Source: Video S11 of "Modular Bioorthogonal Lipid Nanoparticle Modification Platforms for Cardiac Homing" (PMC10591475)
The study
The authors coat synthetic lipid nanoparticles (LNPs) with artificial membrane-binding proteins. A membrane anchor module (protein 1: SpyCatcher3 fused to supercharged GFP, with a polymer surfactant) can be coupled to a second module carrying SpyTag3, mCherry and, in one version, the fibronectin-binding bacterial adhesin CshA. They test how the coated LNPs behave with cultured myoblasts and in living zebrafish larvae.

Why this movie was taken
It is one of a set comparing LNP coatings in the heart, dorsal aorta and caudal vein plexus. Here the heart of a larva 2 days after fertilization is filmed live by confocal microscopy after about 2 nL (about 3 million LNPs) was injected into the duct of Cuvier. These LNPs carry protein 1 only, without CshA or mCherry. Green is GFP from the anchor; red is assigned to mCherry. Single panel; the printed clock runs from 0.00 to 30.30 sec. Scale bar 50 µm.

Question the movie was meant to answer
Where is the GFP signal of LNPs carrying only the anchor module seen in the heart region, and does it stay or move over time?

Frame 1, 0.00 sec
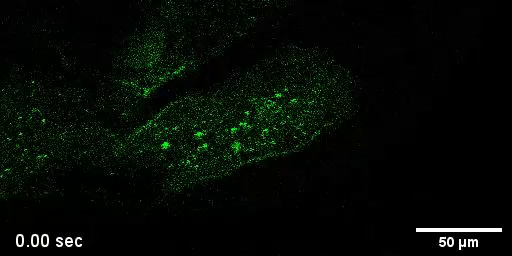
The larva's heart at two days is a looped two-chambered tube, in which thin beating muscle encloses a layer of matrix and an endocardial lining that faces the blood. The duct of Cuvier drains into its inflow, so injected LNPs should be swept through atrium and ventricle with each beat, normally two to three per second, and then recirculate. The experiment asks whether the anchor alone, a supercharged GFP held in the lipid membrane by surfactant, makes particles stay in the heart without the fibronectin-binding CshA. Retained particles should move back and forth with the wall, whereas free ones should pass through with the blood.

GFP signal is already present in the heart region. It collects in a scatter of puncta within an elongated, rounded lobe, probably a cardiac chamber, with fainter spots in neighbouring tissue. The largest puncta are roughly 3–5 µm across, too large for single nanoparticles unless blurred by motion, so they are probably LNP clusters or particles gathered on or inside cells. The weak haze and brighter tissue margins could be dispersed LNPs or autofluorescence. No clear mCherry signal appears, as expected for this coating. A single frame cannot show whether the puncta are attached or in transit.

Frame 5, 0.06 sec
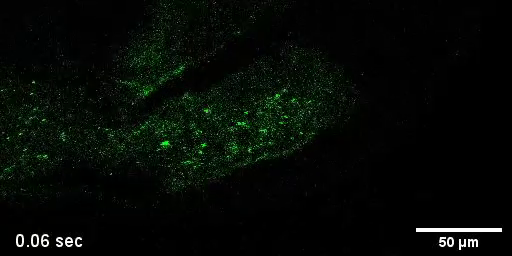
Within about 60 ms, a fraction of a heartbeat, the GFP puncta separate into ones that hold position and ones that do not. The brightest cluster in the lobe, a smaller one beside it and several in the neighbouring tissue stay within about 1 µm of where they were. Blood moving at hundreds of micrometres per second would have carried them well away, so they are probably held on or in cells, although a slack phase of flow could also spare them.

Other puncta do not persist. One bright spot near the middle of the lobe is gone, another has dimmed, and a new spot has appeared toward the lobe's inner edge, about 14 µm from the lost one. These could be LNPs, or cells carrying them, travelling in blood or crossing the focal plane; two frames cannot link them as one particle. The lobe's outline barely shifts, but a thin optical section gives little sign of wall moving in depth, so wall-held clusters slipping out of focus remain as likely as transit. A full beat is needed to test retention.

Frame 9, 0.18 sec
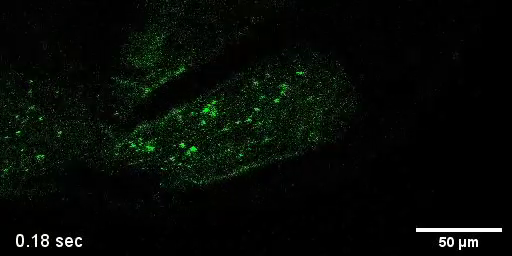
The lobe is now visibly beating, which supports its being a cardiac chamber. Its inner end first rounds up and bulges into the dark gap beside it, then within another 60 ms draws back into a taper toward the neighbouring tissue, widening the gap. This could be filling followed by emptying, or the chamber swinging through the focal plane.

GFP puncta inside the chamber seem to be carried with this motion. The brightest inner cluster holds through the bulge and then swings about 11 µm toward the inner end within 60 ms, while a smaller punctum beside it moves about 6 µm the same way. A cluster toward the outer end probably dips some 8 µm inward during the bulge and swings back, and another group comes into view near the gap-facing wall. A shared stroke like this is what wall-bound LNPs should show, although blood could carry neighbours together too, and none has yet completed a beat. Puncta in the tissue beyond the inner end shift only 1–3 µm, so those are more convincingly retained, though outside the beating lobe.

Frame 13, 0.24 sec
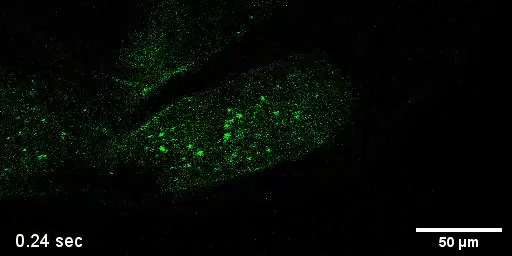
The chamber is still moving, and its GFP puncta now look more like particles carried by tissue than particles swept through in blood. Near the inner end, a close pair of puncta shifts about 4 µm toward the outer end and keeps nearly the same spacing. A neighbouring bright punctum appears to move roughly 8 µm the same way. The cluster near the gap-facing wall is replaced by one about 13 µm farther out and deeper in the chamber, perhaps the same group stretched into a new arrangement.

If these matches are right, speeds are roughly 70–220 µm/s. The shared direction and unequal distances would fit LNPs held on a wall that deforms as it beats, though slow blood could carry groups similarly. The chamber's outline changes less than the puncta do, so wall carriage remains unproven; their return on the next beat would test it. Puncta in the adjoining tissue shift only 1–2 µm, still consistent with retention there.

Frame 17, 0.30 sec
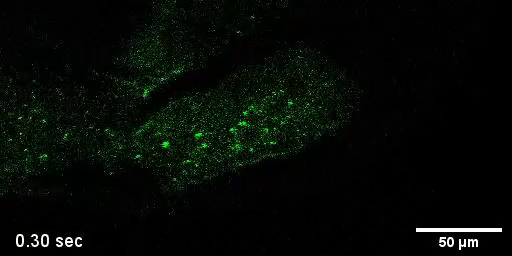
The chamber completes its first full beat and most of its bright GFP puncta return to where they started, so LNPs held on or in the beating wall now become the best reading. The outer part swings about 5 µm toward the gap along much of its length. As it does so, the brightest inner punctum recoils the last few micrometres to the exact site it held at 0.00 s, after an inward stroke of roughly 9–11 µm. The pair beside it and most of the mid-chamber puncta are also back: about 11 of the 16 brightest lie within roughly 1 µm of their starting places, although hardly any did in mid-beat.

The spot that vanished at 0.06 s is among those restored, so its loss was probably a wall-held cluster leaving focus. Particles free in blood would not reassemble a pattern like this. A few puncta, mainly toward the outer end, have not returned and may be in transit or out of focus. Most puncta in the adjoining tissue remain within about 1–2 µm. The interval fits a beat of about 0.3 s.

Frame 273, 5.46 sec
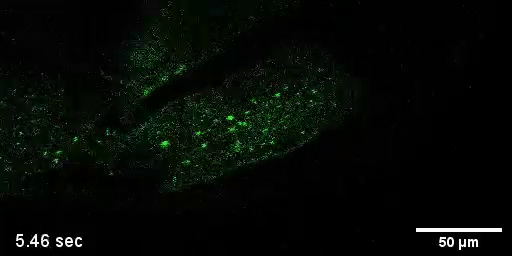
Over roughly 16 beats, the chamber keeps much of its GFP-positive population, so retention on or in its wall gains strong support. The brightest inner punctum, the pair beside it and several mid-chamber puncta have the same arrangement, mostly within about 1 µm. The pattern breaks up and reforms with every beat, about every 0.32 s (3.1 beats per second). Without CshA, the anchor's supercharged surface may adsorb to the vessel lining, as cationic liposomes do in zebrafish embryos (PMC7371701), or cells may have taken LNPs up; the movie cannot identify the layer or exclude autofluorescent granules. One mid-chamber punctum is newly bright, so some turnover remains possible.

The adjoining tissue shows two behaviours. Four puncta hold their sites apart from a small movement with the beat. Others creep toward the chamber, one covering about 15 µm in 1.8 s, or 8 µm/s. That is slow for cardiac blood but far faster than cells usually crawl, so clusters or LNP-laden cells are probably rolling along the lining of a blood space that may feed the chamber.

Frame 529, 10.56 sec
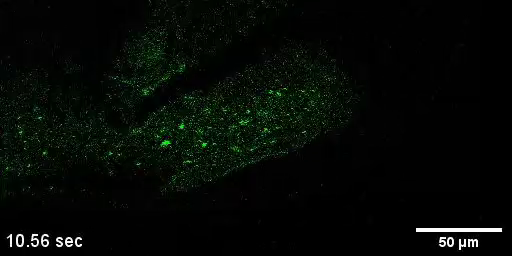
The chamber keeps its core GFP-positive population through another 16 beats, which strengthens the case for LNPs held on or in its wall. The brightest inner punctum, a smaller one beside it, the mid-chamber pair and a group nearer the outer end all lie within about 1–2 µm of their earlier places. In the latest beat, the inner end bulges and the pattern scatters within 60 ms, then reforms more slowly, about 0.30 s after the beat began.

Around this stable core, some puncta move along. The mid-chamber punctum that had newly brightened is missing, so it was probably in transit or has left focus. Another now sits near the brightest one, but over the last two beats it has crept about 6 µm, so it is probably rolling on the wall and not yet captured. In the adjoining tissue, the four fixed puncta are still in place. A creeping one speeds up from about 9 to some 20 µm/s, reaches the junction with the chamber near 8 s and vanishes there, probably swept in or out of focus. The chamber shows no obvious net washout or accumulation.

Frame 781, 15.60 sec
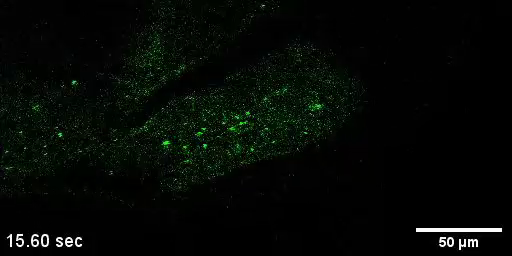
The chamber still carries a durable GFP-positive core after another 16 beats, so at least part of the anchor-only LNP signal has been held there for more than 15 s. The brightest inner punctum, a smaller mid-chamber one and the mid-chamber pair return to within about 1 µm. Within the latest beat the pattern holds for about 60 ms, breaks up as the inner end balloons, and is largely rebuilt within 0.18 s.

Around that core, other clusters travel slowly along the chamber. The punctum I thought was rolling near the brightest one has gone. A bright cluster near the outer end moves to and fro by roughly 15 µm with the beat, yet over the last 3 s it has probably also crept about 18 µm toward the outer end, which suggests loose contact with the wall. In the adjoining tissue, a prominent punctum that might look freshly captured has crept about 15 µm toward the chamber in 3 s, roughly 5 µm/s, so it too is more likely rolling, past neighbours that stay fixed.

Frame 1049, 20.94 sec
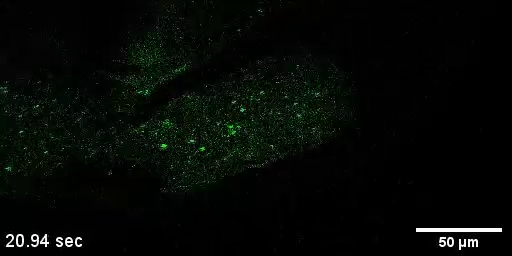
The chamber takes in a cluster from the adjoining tissue during this interval, while its innermost LNP clusters stay held. A bright punctum rolls about 30 µm toward the chamber in 2.4 s (13 µm/s), hesitates at the junction for about two thirds of a beat, then crosses: near 18.1 s it leaves the junction and what is probably the same punctum appears about 24 µm inside, 60 ms later. It passes beside the brightest inner punctum and is lost within another 0.2 s. So the adjoining space probably feeds the chamber, and arriving particles need not stick. At almost the same time, a mid-chamber cluster held at its site since the start disappears, which may be a release.

The inner punctum and its partner remain after another 17 beats, about 21 s in all. In the latest beat both swing about 10–12 µm inward within 60 ms and recoil in the next, staying about 23 µm apart, as wall-bound or internalized LNPs should. A cluster near the outer end lies up to about 10 µm beyond its earlier place, probably still creeping. The puncta fixed in adjoining tissue and across the gap persist.

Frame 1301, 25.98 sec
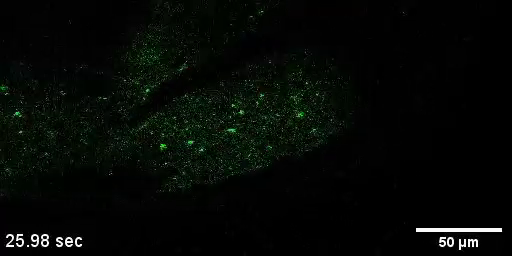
The chamber still holds its innermost GFP-positive clusters after another 16 beats, extending inner-site retention to about 26 s without CshA. The brightest inner punctum and its partner sit within about 1–2 µm of their earlier places. Late in the latest beat they again swing inward together, by about 10–12 µm in 60 ms, then recoil, repeating the stroke expected of LNPs carried by the wall. A bright group near the gap-facing wall shows only in this late phase, so wall-bound clusters probably cross the focal plane.

The rest of the core has thinned. Compared at the same beat phase, clear chamber puncta are about 40% fewer than in the first 5 s, so the sparser signal is not only beat phase; bleaching, focal drift and some detachment could all contribute. A punctum near the brightest one crept inward at about 11 µm/s for three to four beats and was gone by 21.6 s. An outer-end punctum makes a roughly 8 µm excursion and returns. In adjoining tissue, the newly prominent punctum has crept toward the chamber at about 2 µm/s, while fixed neighbours stay.

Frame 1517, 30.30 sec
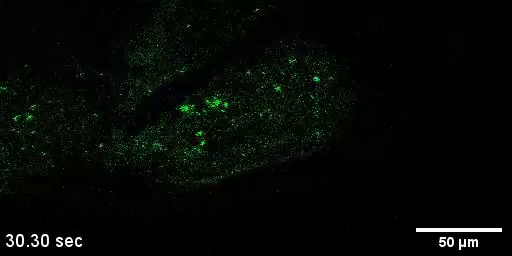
The anchor-only LNPs end the movie still partly held in the chamber, moving with its beat, so some of the signal is retained rather than washed through over 30 s. The inner punctum and partner sit at their sites through 30.24 s, about 23 µm apart. At 30.30 s the wall is in mid-stroke and the inner one blurs out of view, as it has on other beats. The bright group near the gap-facing wall nearly vanishes within 60 ms as the chamber reshapes, reappears faintly, then recovers within about 3–4 µm of its place one beat earlier, 0.30 s before, which fits wall-bound clusters crossing the focal plane.

The adjoining tissue keeps its fixed puncta, now dimmer, and its creeping ones. The prominent punctum has moved about 7 µm toward the chamber since 25.98 s, with a second following it, so this pair is loosely held and not anchored. Another seems to speed up at the junction just before the end.

CshA therefore seems unnecessary for some cardiac retention, probably through charge-driven sticking or uptake, although net exchange and the cell layer remain unresolved.

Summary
The larval heart beats 3.1–3.2 times a second, about 95 beats in all, and the anchor-only LNPs in it behave as a held population plus a slowly moving one. At 0.00 s, GFP puncta are already scattered through the probable chamber and adjoining tissue. The chamber deforms, its inner puncta swing about 10 µm toward the inner end and recoil, and by 0.30 s about 11 of the 16 brightest are back within roughly 1 µm. This repeats on beat after beat. The brightest inner punctum and its partner keep their sites throughout; at 30.30 s the inner one is only out of view in mid-stroke. This is best explained by LNPs stuck to the wall, probably by the supercharged anchor, or taken up by cells.

A second population creeps at about 2–13 µm/s. In adjoining tissue it moves toward the chamber, and near 18.1 s one cluster is followed to the junction and probably into the chamber, where it is lost within about 0.2 s. Puncta inside the chamber also creep, in both directions.

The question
The movie answers partly. GFP lies in discrete puncta within the probable chamber, in tissue beyond its inner end and in tissue across the gap; no convincing mCherry appears. In all three places some puncta stay for the whole 30 s. In the chamber they move several micrometres with each beat and return. Others move on, and at matched beat phase the chamber ends with fewer clear puncta than it began with, through detachment, bleaching or focal drift.

The movie does not show which cell layer holds the signal or what fraction of the injected LNPs remains. Other heart recordings from the same study help only as a rough guide. One shows GFP and mCherry as a near-continuous rim around the chamber, unlike the puncta here. Another shows mCherry-range signal in the blood but no GFP puncta, which argues against natural green granules, if the settings matched.

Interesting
First, the held signal is in sparse clusters several micrometres wide, not an even coat. In zebrafish embryos, cationic liposomes adsorb to vessel walls, aggregate in blood and enter macrophages (PMC7371701), so LNPs may have clumped before landing, or cells may have concentrated them. The clustering is clear but its cause is not. Endocardial and macrophage reporters, a lysosomal dye and endocytosis inhibitors would separate these.

Second, some clusters or LNP-laden cells seem to roll, at speeds too slow for free cardiac blood and too fast for ordinary crawling. They speed up near the junction, where flow is probably strongest. Weak, reversible charge contacts could do this. I have moderate confidence in the rolling and low confidence in its cause; labelled endothelium and blood cells, with a charge-neutral anchor as control, would test it.

Third, the diffuse haze falls steadily over 30 s, by roughly 15–30% in the chamber. Tissue across the gap dims by about 20% too, and the brightest held punctum by about 10%. The shared fall makes bleaching or focal drift likelier than clearance from blood. Imaging with intermittent illumination, alongside an uninjected larva, would test it.

